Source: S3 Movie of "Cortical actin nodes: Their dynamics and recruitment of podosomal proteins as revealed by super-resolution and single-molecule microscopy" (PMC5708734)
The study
The authors use super-resolution and single-molecule fluorescence microscopy to examine actin structures near the plasma membrane of cultured cells, mainly fibroblastic NRK cells without external stimulation.

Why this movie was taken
It shows a new probe, Lifeact-TM: the actin-binding peptide Lifeact on the cytoplasmic side of a membrane-spanning segment from syntaxin 4, with an extracellular ACP tag. Live NRK cells express it with Lifeact-mGFP. Green: Lifeact-mGFP, marking actin filaments; the paper calls the thick straight structures stress fibers and small dot-like or elongated ones actin-pl-clusters. Red: single Lifeact-TM molecules labelled with SeTau647. One merged panel, after a title card. TIRF microscopy of the bottom membrane, facing the coverslip, at 37°C. Recorded at 60 frames per second (16.7 ms per frame), played at 30. Scale bar 5 µm. No clock is printed. The text calls the two colours simultaneous, but the methods say green was recorded before the single-molecule channel, so whether green is live throughout is unsure.

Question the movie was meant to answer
How do individual Lifeact-TM molecules behave in the membrane, and does this differ between places with and without visible actin structures?

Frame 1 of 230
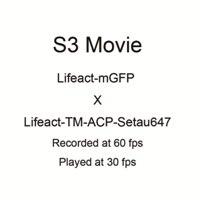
The system is the actin cortex just beneath the bottom plasma membrane of a living, unstimulated NRK fibroblast, together with proteins that span that membrane. Actin filaments there form contractile stress fibers, small clusters, and a finer membrane-apposed meshwork that, in earlier single-molecule work, hinders the diffusion of transmembrane proteins and lipids. Lifeact-mGFP reports where filaments are dense enough to see; sparse or single filaments may escape it.

Lifeact-TM carries the same actin-binding peptide on a membrane anchor, so it can bind only filaments within molecular reach of the inner membrane surface. Lifeact binds F-actin weakly and exchanges quickly in other studies, so each molecule should probably alternate between free diffusion and brief halts on filaments. A pause on a visible structure would suggest that its actin touches the membrane; a pause elsewhere could mean an unseen filament, though corralling or other obstacles could also slow a molecule. Dye loss must be kept apart from unbinding: an unbound molecule should move off, while a bleached one vanishes.

No cell is in view yet: this title card only names the two probes and confirms recording at 60 frames per second with half-speed playback, so the state of the cortex and the probe is still unknown.

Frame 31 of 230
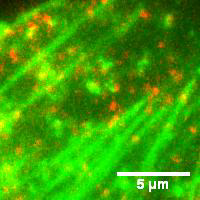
The basal cortex of this NRK cell is organised at two scales: roughly parallel stress fibers, bundled most densely in the lower half, and separate Lifeact-mGFP patches up to about 1 µm across, which fit the paper's actin-pl-clusters. Between them the signal is dim, meaning fewer filaments within TIRF reach, not necessarily none.

Lifeact-TM has reached the plasma membrane everywhere, but unevenly. It crowds at the upper-left cell edge and around the clusters behind it, where single molecules cannot be told apart; elsewhere separate spots lie on or beside fibers and clusters, and also over dim cortex. Few lie over the thickest bundles. Much stress-fiber actin may therefore be too deep for a membrane-anchored peptide to bind, or its sites may already be taken.

This first view cannot separate bound from free molecules. At diffusion rates typical of transmembrane proteins, a molecule moves only about 0.1–0.2 µm per exposure, so even a free one stays a compact spot. Persistence over the coming frames is the test.

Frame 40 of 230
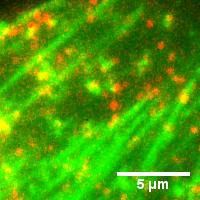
Over these 150 ms, Lifeact-TM shows both mobile and halted molecules, as weak, reversible binding to membrane-apposed actin would predict. One molecule near the cell's upper edge drifts about 0.7 µm across dim cortex. Others stay within roughly 0.1 µm: one beside a central actin-pl-cluster, one at the margin of a stress-fiber bundle, and at least two over cortex with little Lifeact-mGFP. Free diffusion at about 0.5 µm²/s would typically carry them half a micrometre, so these halts probably reflect binding to sparse filaments, though tight corralling or another obstacle remains possible.

On the right-hand stress fiber, a neighbouring molecule seems to approach an existing spot; the separate spot is then gone and the fiber spot stays brighter for several frames. That suggests a second molecule was captured there, although dye fluctuation could mimic it. At least part of this fiber may therefore lie within reach of the membrane.

The fibers and clusters keep their layout, which says little about turnover over so short a time.

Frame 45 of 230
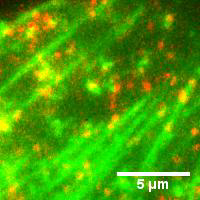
Lifeact-TM keeps both behaviours over these 83 ms. Two molecules near the upper right stay within about 0.2 µm, extending halts already under way. Meanwhile a molecule over dim cortex just beyond the stress-fiber tips, which had kept its place within about 0.15 µm since the first view, leaves it: its site empties at about frame 44, and its signal closes up with a neighbour's into one brighter spot about 0.5–0.6 µm away. Release followed by a chance encounter below the resolution limit would fit; the meeting does not show association.

Beside the central actin-pl-cluster, one molecule remains held. Below it, a bright spot over dim cortex stays put through most of the interval, then becomes faint and drawn out toward the cluster. This could be release from an unseen filament followed by rapid diffusion during the exposure, though a second molecule or bleaching could contribute.

The bright spot on the right-hand stress fiber persists, supporting retention there but not proving that it holds two molecules. The visible actin layout is unchanged, so these differences need no remodelling of the larger structures.

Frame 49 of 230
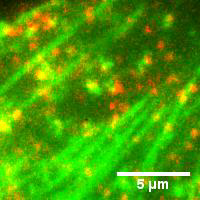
Lifeact-TM now shows a departure followed by a return. Over dim cortex between the central actin-pl-cluster and the right-hand stress fiber, one bright spot separates within about two exposures into dimmer parts that end about 1 µm apart, so it was probably two molecules passing close together. One part settles within about 0.15 µm of the place vacated some 70 ms earlier. Either the same molecule came back or another took the site, so something there, perhaps a sparse filament, retains Lifeact-TM repeatedly.

Beside the central cluster, a faint neighbour drifts in and the held spot grows broader and brighter, suggesting that a second molecule has joined it. Another molecule shifts about 0.7 µm onto the end of the upper-right cluster and lingers for the last exposures, a possible capture by membrane-apposed actin. The two halts farther up continue over sparse Lifeact-mGFP, so retention does not require a dense structure.

The bright spot on the right-hand fiber broadens into two lobes, strengthening the two-molecule reading. The drawn-out signal below the central cluster leaves a compact, stationary spot, so the suggested release was at most brief.

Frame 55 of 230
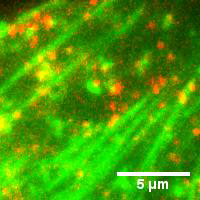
Lifeact-TM shows that a visible actin cluster can hold it loosely rather than pin it. The molecule that settled at the end of the upper-right cluster stays for about another 50 ms, then the signal slides and dims across the cluster, ending about 0.7 µm away. Brief unbinding and rebinding to several filaments would fit, but a faint neighbour may have replaced it. On the bright cluster left of the central one, the overlapping signal fades within a few exposures and a spot then sits at its edge; I can't tell whether this is the same molecule.

Over dim cortex near the right-hand fiber, neighbours crowd in and spread apart again within an exposure or so, but the reoccupied site keeps a spot within about 0.15 µm throughout. The visitors' meetings look like chance, while the site itself holds. Two halts higher up hold within about 0.15 µm, while the molecule above them wanders more. On the right-hand fiber, two spots about 0.8 µm apart persist, strengthening the case for membrane-accessible actin there.

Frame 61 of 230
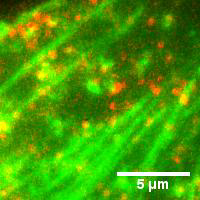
Lifeact-TM shows how differently neighbouring molecules are retained over these 100 ms. On the right-hand stress fiber, the lower spot holds within about 0.15 µm, while the upper one weakens and signal shifts roughly 0.6 µm to the fiber's margin. A second molecule emerges beside the lower spot and ends about 0.7 µm away over dimmer cortex; it may have passed by or briefly bound. Thus even a membrane-accessible fiber probably retains the probe only transiently.

At the upper-right cluster, the molecule brightens at one end, slides off and fades within about 70 ms. Moving before fading favours release over bleaching in place.

Over dim cortex near that fiber, neighbours gather and scatter again, some as faint, broken smears suggesting fast diffusion, yet one spot keeps the same site within about 0.15 µm. A sparse filament with little Lifeact-mGFP could hold it, though rapid exchange of molecules could look the same.

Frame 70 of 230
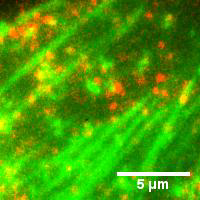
Lifeact-TM shows unequal grip among neighbouring molecules over these 150 ms. Of the two long halts at the upper right, the upper holds within about 0.1 µm and dims only to recover in place, so dimming alone does not mean unbinding. The lower one briefly smears and shifts about 0.15 µm, perhaps a looser attachment or unbinding and rebinding nearby.

Below the central actin-pl-cluster, one molecule stays pinned while broken signal beside it condenses into a compact spot about 0.7 µm away, lasts some 50 ms, then fades out. That fits brief capture and release, though bleaching could have ended it.

Beside the right-hand fiber, a molecule over dim cortex crosses about 1.3 µm, creeping for some 70 ms and then moving quickly, and meets another, though crowding makes its identity uncertain. The held site nearby seems to shift by up to 0.4 µm for an exposure or two, but then two spots are resolved, one of them at the original place. A visitor passing an anchored molecule explains this more simply than a loose hold. The fiber's own lower spot remains held.

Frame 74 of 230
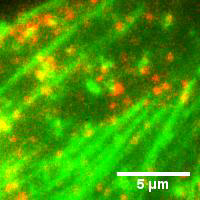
Lifeact-TM shows both the start and the end of halts over these 67 ms. Faint, spread signal just below the elongated actin-pl-cluster left of the two long halts moves about 0.6 µm to the cluster's near end, then tightens and brightens into a compact spot. A fast molecule blurs its signal during each exposure, so this sharpening fits capture by membrane-apposed actin. Another spot sharpens beside the thin upper stress fiber and holds its place for the last two exposures, too briefly to call it bound.

The upper long halt stays bright, then vanishes within one exposure, with no spot drifting away. Bleaching is the likeliest explanation, though release into fast diffusion or a dark state isn't excluded; the disappearance therefore says little about how long binding lasts. Its lower neighbour remains, as do the held spots beside the central cluster and on the right-hand fiber, while molecules over nearby dim cortex still rearrange around one that barely moves.

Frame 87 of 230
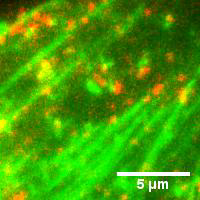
Lifeact-TM keeps one site over dim cortex beside the right-hand stress fiber occupied while others visit it. A spot there stays within about 0.15 µm in nearly every exposure; a neighbour closes up from above, and for much of the last 150 ms the two form one broad, shape-changing signal. A further molecule moves off toward the fiber. A molecule held by a sparse filament with transient companions is the simplest reading, although a tight corral or serial exchange could look alike.

The capture at the elongated actin-pl-cluster is upheld: signal stays at that end for all 217 ms. Spread signal then appears alongside, and the spot ends with two lobes, suggesting a second molecule arrived.

The remaining long halt nearly disappears and returns within about 0.2 µm. Blinking or brief unbinding and rebinding would fit, so the other's sudden loss may not have been bleaching. Beside the thin upper fiber, a spot persists, then stretches and dims, perhaps loosening. The right-hand fiber keeps its lower spot, but its upper one has gone, with signal now at the fiber's margin.

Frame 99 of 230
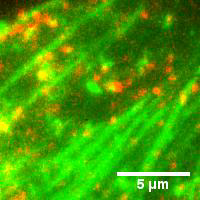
Lifeact-TM behaves over these 200 ms as a probe held firmly at some sites and loosely at others. Over dim cortex beside the right-hand fiber, the broad signal tightens into a mostly compact spot that keeps within about 0.15 µm, as expected when a passing companion leaves an anchored molecule.

At the elongated cluster, the two-lobed signal spreads to about 1 µm on one side within some 30 ms, probably as one molecule leaves. The remaining spot shifts by about 0.3 µm along the cluster's flank, fitting loose binding or hopping between filaments.

Stress-fiber edges also capture briefly. A spot at the tip of the central bundle stays put for about 100 ms, then fades amid smeared signal nearby, suggesting release. By the left-hand fiber, two spots merge and part again about 0.4–0.5 µm apart, so that actin retains the probe loosely, or at neighbouring sites. The right-hand fiber's lower spot dims but recovers in place.

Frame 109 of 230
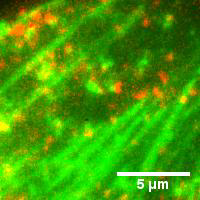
Lifeact-TM shows a probable release from an actin-pl-cluster followed by a brief halt away from it. A spot beside the upper-right cluster moves off over about 33 ms in steps of some 0.3 µm and comes to rest about 0.7 µm away over dim cortex. It stays within about 0.15 µm for roughly 80 ms, long for free diffusion, so a sparse filament may have caught it. A neighbour about 0.9 µm off then drifts closer, and the two merge only in the last exposures, too late to judge association. Faint signal remains on the cluster.

Retention is steadier at the upper margin of the densest stress-fiber bundle, where two separate spots hold within about 0.1–0.15 µm throughout. Filaments at that margin are probably within membrane reach even if the bundle's core is not.

The remaining upper-right halt and the right-hand fiber's lower spot also persist. The held spot beside that fiber elongates for the last 50 ms, again fitting one anchored molecule plus a visitor. By the left-hand fiber, the spot dims for single exposures but recovers in place, which fits blinking or rapid rebinding better than lasting release.

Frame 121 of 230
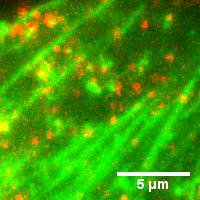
Lifeact-TM finally loses a long hold over dim cortex, beside the right-hand stress fiber. Apart from a gap of about 70 ms early on, that site had kept a spot since the first view, nearly 1.4 s in all. The bright, uneven signal there swells for about 70 ms, then breaks within two exposures into dimmer spots, some about 0.5 µm away. Spreading as it dims favours release over bleaching alone, so even this attachment was reversible, though crowding hides which molecule was anchored.

New halts begin meanwhile. Toward the central actin-pl-cluster, smeared signal tightens into a compact spot that keeps within about 0.2 µm for the last 70 ms, a possible capture by sparse filaments. At the end of the thin upper fiber, signal fades and spreads, then a spot about 0.4 µm away holds for roughly 100 ms, fitting rebinding or a second molecule.

Visible actin also retains the probe steadily: the two spots on the dense bundle's upper margin persist, a third, present since the first view, holds deeper among its fibers, and one stays at the lower edge of the cluster above the central one. Some membrane-accessible filaments therefore probably lie beyond that margin.

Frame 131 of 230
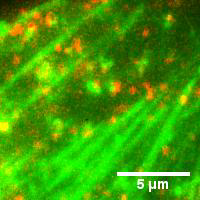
Lifeact-TM shows a contrast over these 167 ms between lasting retention at actin edges and endings elsewhere. Spots stay at the flanks of the two central actin-pl-clusters, and the right-hand fiber's lower spot holds within about 0.1 µm. These sites probably offer membrane-accessible filaments, with rebinding possibly prolonging each stay.

Over dim cortex below the central clusters, a site occupied with interruptions since the first view, about 1.5 s, fades out within a few exposures. Its surroundings are no brighter in Lifeact-mGFP, so long stays do occur away from visible actin. Beside the clusters, a spot swells and then parts into two signals about 1 µm apart, suggesting a passing encounter. At the tip of the stress-fiber bundle, a spot keeps within about 0.2 µm. Near the top, another molecule drifts about 0.6 µm, much as expected for free diffusion.

Visible actin does not guarantee permanence: the spot by the thin upper fiber disappears, and so, within 33 ms, does the one deeper in the bundle after about 1.5 s. Bleaching or release would fit both; the long stay still supports accessible filaments inside the bundle. The long halt at the upper right dims and elongates, perhaps loosening.

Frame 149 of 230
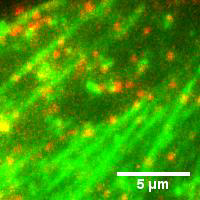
Lifeact-TM shows that long retention need not mean being fixed to one filament. On the left-hand central actin-pl-cluster, signal shifts along the rim over about 0.6 µm during these 300 ms but stays in contact, as repeated unbinding and rebinding might produce, though exchange of molecules would look similar. On its right-hand neighbour, a spot stays at the outer flank throughout. The two spots on the dense bundle's upper margin have now kept their places for about 1.6 and 2.0 s.

The upper-left stress fiber also captures the probe: one spot holds for about the last 200 ms, with others appearing along the fiber, so its actin too seems membrane-accessible.

Over dim cortex above the central clusters, faint signal tightens into a spot that keeps within about 0.1 µm for the last 100 ms, a probable capture by sparse filaments. The upper-right halt sharpens again within about 0.2 µm of where it has stayed since the first view, so its apparent loosening was temporary. A faint, compact Lifeact-mGFP spot, about a fifth brighter than its surroundings, lies at that place, so a small actin patch may be what holds it.

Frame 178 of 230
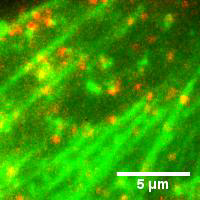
Lifeact-TM now shows that occupancy of an actin-pl-cluster can change while its visible actin persists. The left-hand central cluster loses the signal at its tip within about 170 ms and stays largely bare, whereas its right-hand neighbour keeps signal for all 483 ms, moving between its flank and lower rim by about 0.3–0.5 µm. The left-hand cluster's rim stays within about a tenth of its earlier Lifeact-mGFP brightness, so unbinding or bleaching explains its loss better than disassembly, although its core is too bright to judge.

The cluster above them differs. Its lower-edge spot, held since the first view for about 2.1 s, vanishes within an exposure or two, and signal later appears on its opposite side. That flank has lost nearly a fifth of its Lifeact-mGFP gradually since the start, so actin there is remodelling, and loss of filaments could have contributed; the abruptness equally fits bleaching.

Over dim cortex, the recent halt above the central clusters shifts about 0.7 µm, then disappears. Beside the upper-left fiber, broken signal tightens into compact spots, probably new captures. The upper-right halt, the right-hand fiber's spot, one at the bundle's tip and one at its upper margin keep their places, so lasting retention occurs on faint as well as dense actin.

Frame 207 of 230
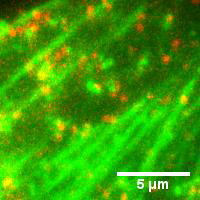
Lifeact-TM returns to an actin-pl-cluster it had vacated, so that site still binds. Signal reappears at the tip of the left-hand central cluster, is missing for about 80 ms, then returns, favouring release or bleaching over cluster disassembly as the cause of the earlier loss. Around its right-hand neighbour, signal spreads along the rim but stays low over the core, probably from several molecules or hopping between peripheral filaments.

Contact with visible actin need not hold the probe. One molecule crosses dim cortex, reaches the upper right-hand fiber, and is gone from there about 80 ms later, while the fiber's lower spot stays put for all 483 ms.

The long upper-right halt finally gives way. It keeps within about 0.1–0.15 µm of its faint Lifeact-mGFP spot for roughly another 350 ms, making about 2.9 s since the first view, then dims over three exposures, and a bright spot appears 0.3 µm away without a gap. Release from that site fits, though a second molecule could have replaced the first; another molecule had been wandering almost 2 µm nearby. Near the central clusters, another halt ends as signal moves away, favouring release over bleaching.

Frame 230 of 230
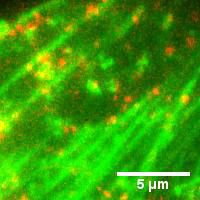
Lifeact-TM ends the movie showing slow travel as well as halts. The bright molecule that took over from the long upper-right halt creeps about 0.6 µm in small steps over these 383 ms, and a neighbour wanders about 1 µm. The faint Lifeact-mGFP spot stays behind, so the molecule has left that site. Repeated binding to sparse filaments, or hops between membrane compartments, could slow it this way.

Beside the right-hand fiber, spread signal tightens, holds within about 0.1 µm for roughly 130 ms, then vanishes within 50 ms: probably a brief capture ended by release or bleaching. The fiber's own spot holds throughout. At the dense bundle's upper margin, one of the two lasting spots vanishes between consecutive exposures after about 3 s, as single-step bleaching would look, although fast release is not excluded; the other remains. Signal at the left-hand central cluster's tip weakens and returns, while its neighbour's outer flank stays occupied, as expected of separate visits versus prolonged rebinding.

Stress fibers keep their layout, but the cluster above the central pair gains Lifeact-mGFP on its far edge as its near flank stays dimmer, so small actin structures remodel within seconds. Overall, retention occurs at some actin edges and over dim cortex, but visible actin neither guarantees it nor is required.

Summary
In this NRK cell, membrane-anchored Lifeact-TM moves through the bottom membrane and halts repeatedly, probably by binding filaments within reach of the inner membrane surface. Lifeact-mGFP shows stress fibers that kept their layout for the 3.3 s after frame 31 (time 0). Small structures changed gradually: the cluster above the central pair lost nearly a fifth of its signal on one flank and gained on its far edge, and a faint patch appeared over dim cortex. These changes did not follow Lifeact-TM, so the actin channel was probably live.

Mobile and halted molecules were both evident by 0.15 s (frame 40). A probable capture at an elongated cluster followed at 0.72 s (frame 74). Two halts over dim cortex ended at about 1.4 and 1.5 s (frames 113 and 122), the first by spreading, probably release. Between about 2.0 and 2.9 s (frames 149–207), the left-hand central cluster lost its signal and regained it. A 2.9 s halt on a faint patch at the upper right gave way at frames 200–203, and a margin spot of the dense bundle vanished in one exposure at frame 212. Sites on the right-hand fiber and on a cluster near the upper-right cell edge stayed occupied throughout. Bleaching, blinking, exchange and crowding, worst at the upper-left edge where the probe is densest, obscure many endings.

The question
Largely, for this cell. Lifeact-TM alternates between movement and temporary halts (frames 31–40, 74–87, 109–121), and place matters. Among about 100 separate places where a spot held still for at least 200 ms, about 31% lay on locally bright actin, against 17% expected when the same pattern was shifted across the cell. Mobile stretches showed no such preference (18%). Of the 25 most persistently occupied sites, 16 lay on such actin, which covers 17% of the field. They include the right-hand fiber, the bundle's upper margin and the cluster near the upper-right edge.

Yet about 40% of halts had no such actin within 0.2 µm, two lasting about 1.4 and 1.5 s, and some molecules soon left visible actin (frames 61, 207). Visible actin therefore raises the chance of retention without being necessary or sufficient. One cell and no non-binding control cannot show that the halts, especially those over dim cortex, are actin binding. Some could be dye or protein stuck to the coverslip, a known difficulty when imaging the bottom membrane (PMC4265843).

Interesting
1. Lifeact-TM often sits at the rims of actin-pl-clusters and the margins of stress fibers, and its spots are only about 0.6 times as dense over the thickest bundles as on average. The probe's own channel shows this and the two channels align to about 0.1 µm, so masking or misregistration is unlikely. Core actin may lie too deep, or its sites may be occupied. Confidence is moderate. Single-molecule maps with 3D super-resolution of actin would test it.

2. Several sites stay occupied for 1.4 to 3.3 s. Lifeact binds F-actin with only micromolar affinity (PMC7717565), and imaging of fixed cells used exposures of about 40 ms to match its bound time (PMC7842966). Rebinding, exchange, clustering of the probe, a non-actin obstacle or coverslip adhesion could explain the difference. The persistence is clear, the cause unknown. Sparse two-color labeling would reveal exchange; a Lifeact-dead TM probe or latrunculin would test actin dependence.

3. At the upper right, a spot keeps to a faint actin patch for 2.9 s, then a bright molecule 0.3 µm away creeps about 0.6 µm in small steps (frames 203–230) while the patch stays. This could be release followed by serial binding or hops between membrane compartments. Confidence is low, because one molecule may have replaced the other. Faster tracking of Lifeact-TM against a TM-only control would separate these.

